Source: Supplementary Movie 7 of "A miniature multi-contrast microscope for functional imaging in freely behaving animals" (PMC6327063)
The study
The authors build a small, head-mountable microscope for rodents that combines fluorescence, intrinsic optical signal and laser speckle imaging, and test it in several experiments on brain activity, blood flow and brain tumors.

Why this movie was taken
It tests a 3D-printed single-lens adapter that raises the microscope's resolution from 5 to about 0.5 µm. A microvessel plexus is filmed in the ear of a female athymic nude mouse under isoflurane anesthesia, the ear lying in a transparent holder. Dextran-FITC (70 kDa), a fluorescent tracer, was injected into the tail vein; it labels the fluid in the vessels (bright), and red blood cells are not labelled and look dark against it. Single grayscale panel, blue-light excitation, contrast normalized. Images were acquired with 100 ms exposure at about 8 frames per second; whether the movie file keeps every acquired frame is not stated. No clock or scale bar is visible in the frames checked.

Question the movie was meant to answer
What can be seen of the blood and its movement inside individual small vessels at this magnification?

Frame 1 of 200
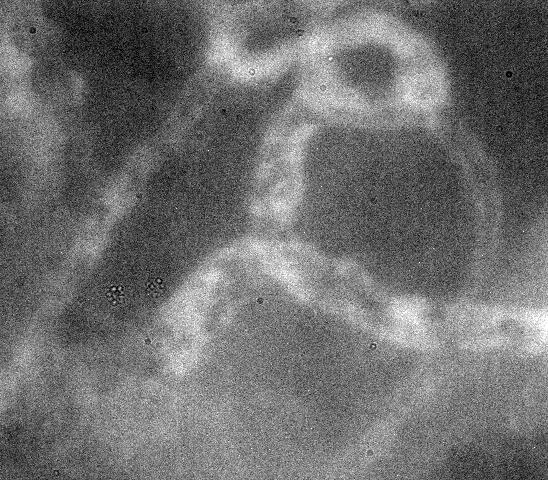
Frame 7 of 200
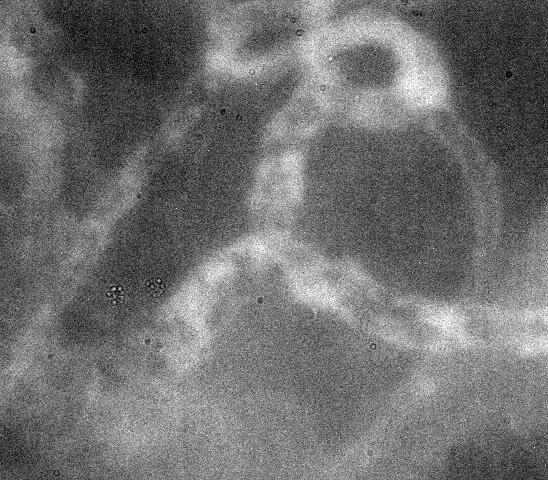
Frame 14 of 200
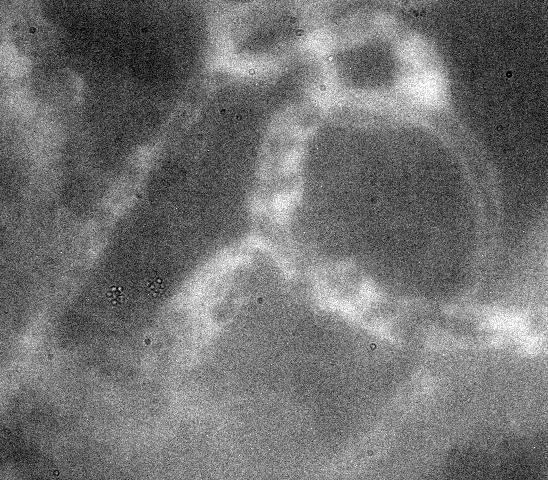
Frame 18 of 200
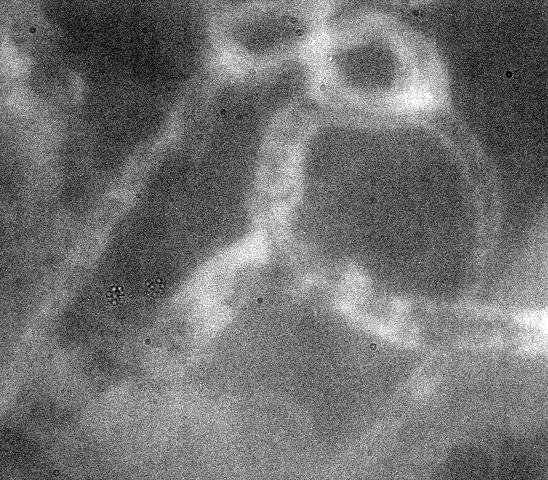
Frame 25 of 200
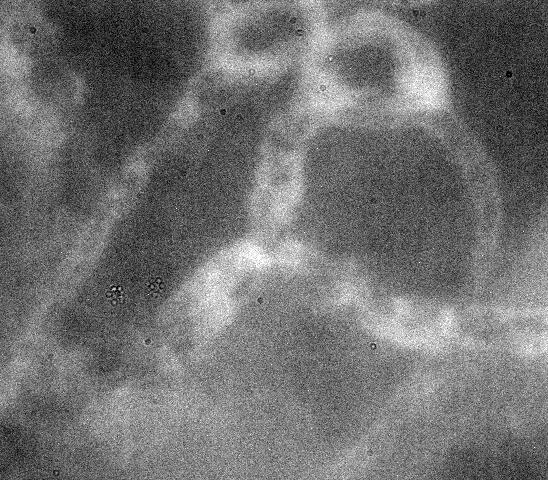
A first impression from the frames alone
The limb may work as a to-and-fro bridge, so the plasma it delivers early may have come from the junction in an earlier reverse stroke. Seen: at frame 1 the limb holds a short plasma-rich column near the junction, while its far part is dim and hard to tell from tissue. As the limb drains forward (to about frame 90), dim, fairly even content follows the plasma and little new bright plasma arrives from the far end. After the reversal, plasma and dark cores enter from the branch side. From about frame 154 they fill the far segment, showing a wide continuation with at least two apparent extensions that were hardly visible before. Inference: blood from the far end is red-cell-rich or poorly labelled, whereas junction blood is plasma-rich. The opening plasma column could then be a leftover of an earlier reversal, and the movie may catch a little over half of a slow oscillation, not a single switch. Established: vessels linking two nearly equal pressures can reverse easily.

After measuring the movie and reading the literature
A small ear vessel switches its flow direction
In one mouse ear, one short vessel first carries blood haltingly toward a junction with three brief backward steps, then turns around and fills with bright plasma from the junction; this fits a link between two nearly equal pressures, but the movie is too short to show whether it keeps swinging back and forth.

What cannot be tested comes first. There is one mouse, one ear movie and one lasting reversal, with no pressure, breathing or red-cell label. Cause and repetition stay open.

The first reader described a limb that drains toward a junction, reverses, and only then fills its far part with plasma and dark cores. The pixels confirm this. The far part darkens from about 114 to 95 grey levels by frames 71-80 and reaches about 165-186 by frames 181-190. The plasma edge retreats from 144 to 79 px from the junction and is back by about frame 121. Drift is at most 0.4 px, and the dim far content moves with the limb on a separate path (r = 0.96), so this is filling, not refocusing. The far vessel is darker than both flanks at 12 of 33 positions only, so red-cell-rich blood is likely (about 60%), but low tracer is possible.

The forward phase is not smooth. Surges of 22-27 px alternate with stalls and small backward steps of +6, +3 and 0 px at frames 26-31, 43-48 and 60-62. The last is near the noise of the tissue control. Their spacing is not a proven rhythm (p = 0.19).

At 5 of 5 outward peaks in frames 1-90 the right branch slows and the vertical vessel speeds up, once barely; at 5 of 5 troughs the opposite holds. With near-zero, sign-changing flow, this supports a bridge between nearly equal pressures (about 75%). Which side drives it is inferred. Falling far-end pressure fits up to about frame 110. Against it, the feeder beside the far end does not follow the pulses reliably, and later the vertical vessel and right branch both slow, which fits rising resistance on the right.

Was the opening plasma left by an earlier reverse stroke? The start resembles frame 144 (r = 0.81), but without the lengthwise profile the match is 0.58, and 3 of 4 other templates do as well. The brief reversals are far too small to load the limb, and a plasma gap from the far end is possible. I put it at about 40%. A slow oscillation cannot be judged.

The paper reports red-cell flux and velocimetry, not a reversal. The nearest paper opened, PMC9270315, predicts flow in either direction and oscillation in redundant vessels; PMC6750893 describes opposing fluctuations at bifurcations. What is left is one well-recorded example. Movie 6 cannot test it. Several minutes with respiration logged, red cells labelled and the far end centred would decide.

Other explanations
(1) One lasting switch with irregular small flow fluctuations, no slow oscillation: about 55%. For: 1 of 1 lasting reversal, no return by frame 200. Against: only about 200 frames.
(2) Opening column is a plasma gap that came from the far end: about 40%. For: plasma gaps are ordinary; only about 60 px of far-end blood passed. Against: no similar bright segment arrives in about 80 frames.
(3) Right-side resistance or back-pressure rises and diverts flow into the limb: about 45% as the main driver after frame 110, low before. For: vertical and right both slow then. Against: the feeder slows as well.
(4) Far end out of focus or tilting into view: about 5%. Against: drift at most 0.4 px, moving dim content, advancing front. Sharpness does vary modestly.
(5) Low tracer rather than many red cells at the far end: about 25%. Grey level cannot separate them. Against: the neighbouring feeder is bright from frame 1.
(6) Slow self-driven oscillation from uneven red-cell splitting: about 12%. Less than one cycle recorded.
(7) Breathing as cause of the brief pulses: cannot tell. The 17-frame peak is not beyond a red-noise model (p=0.19) and is absent later.

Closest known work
PMC9270315 (opened at passages), the nearest: model of a redundant vessel joining two main branches, with no flow, flow either way, or oscillation. Same: a connecting vessel near zero flow that can take either direction. Different: theory; self-sustained oscillation, none shown here. It cites in vivo fluctuations (Kimura 1996; Kiani 1994), not opened.
PMC6750893 (opened at passages): daughter velocities at diverging bifurcations fluctuate in opposite sense because red cells alternate between them. Same: opposite fluctuation of limb and right branch, and a possible local cause after frame 90. Different: brain capillaries, time-averaged analysis; no reversal in the passages read.
PMC5114676, PMC7571285 (abstracts only): uneven red-cell partitioning in vitro.
PMC12425429 (abstract only): flowmotion from vasomotion.
Left as new: only a filmed drain, turn and refill of one skin vessel with its neighbours' speeds. Searches match titles and abstracts only.

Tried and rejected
Rejected: out-of-focus or drift; dim part as still tissue; steady forward flow before the switch.
Withdrawn from my first draft: a 17.5-frame rhythm (p=0.19 against red noise); the feeder as support for the pulses (p=0.10 and 0.39); 'darker than the tissue on both sides' as a general statement (12 of 33 positions); the frame-144 match as specific evidence.
Not used: right-arc velocities (correlation about 0.5); the threshold-150 edge, which fails when dark cores cross it. The still-tissue control gave up to about 1 px/frame and a correlation of -0.45 with the limb, so the smallest backward step is weak.

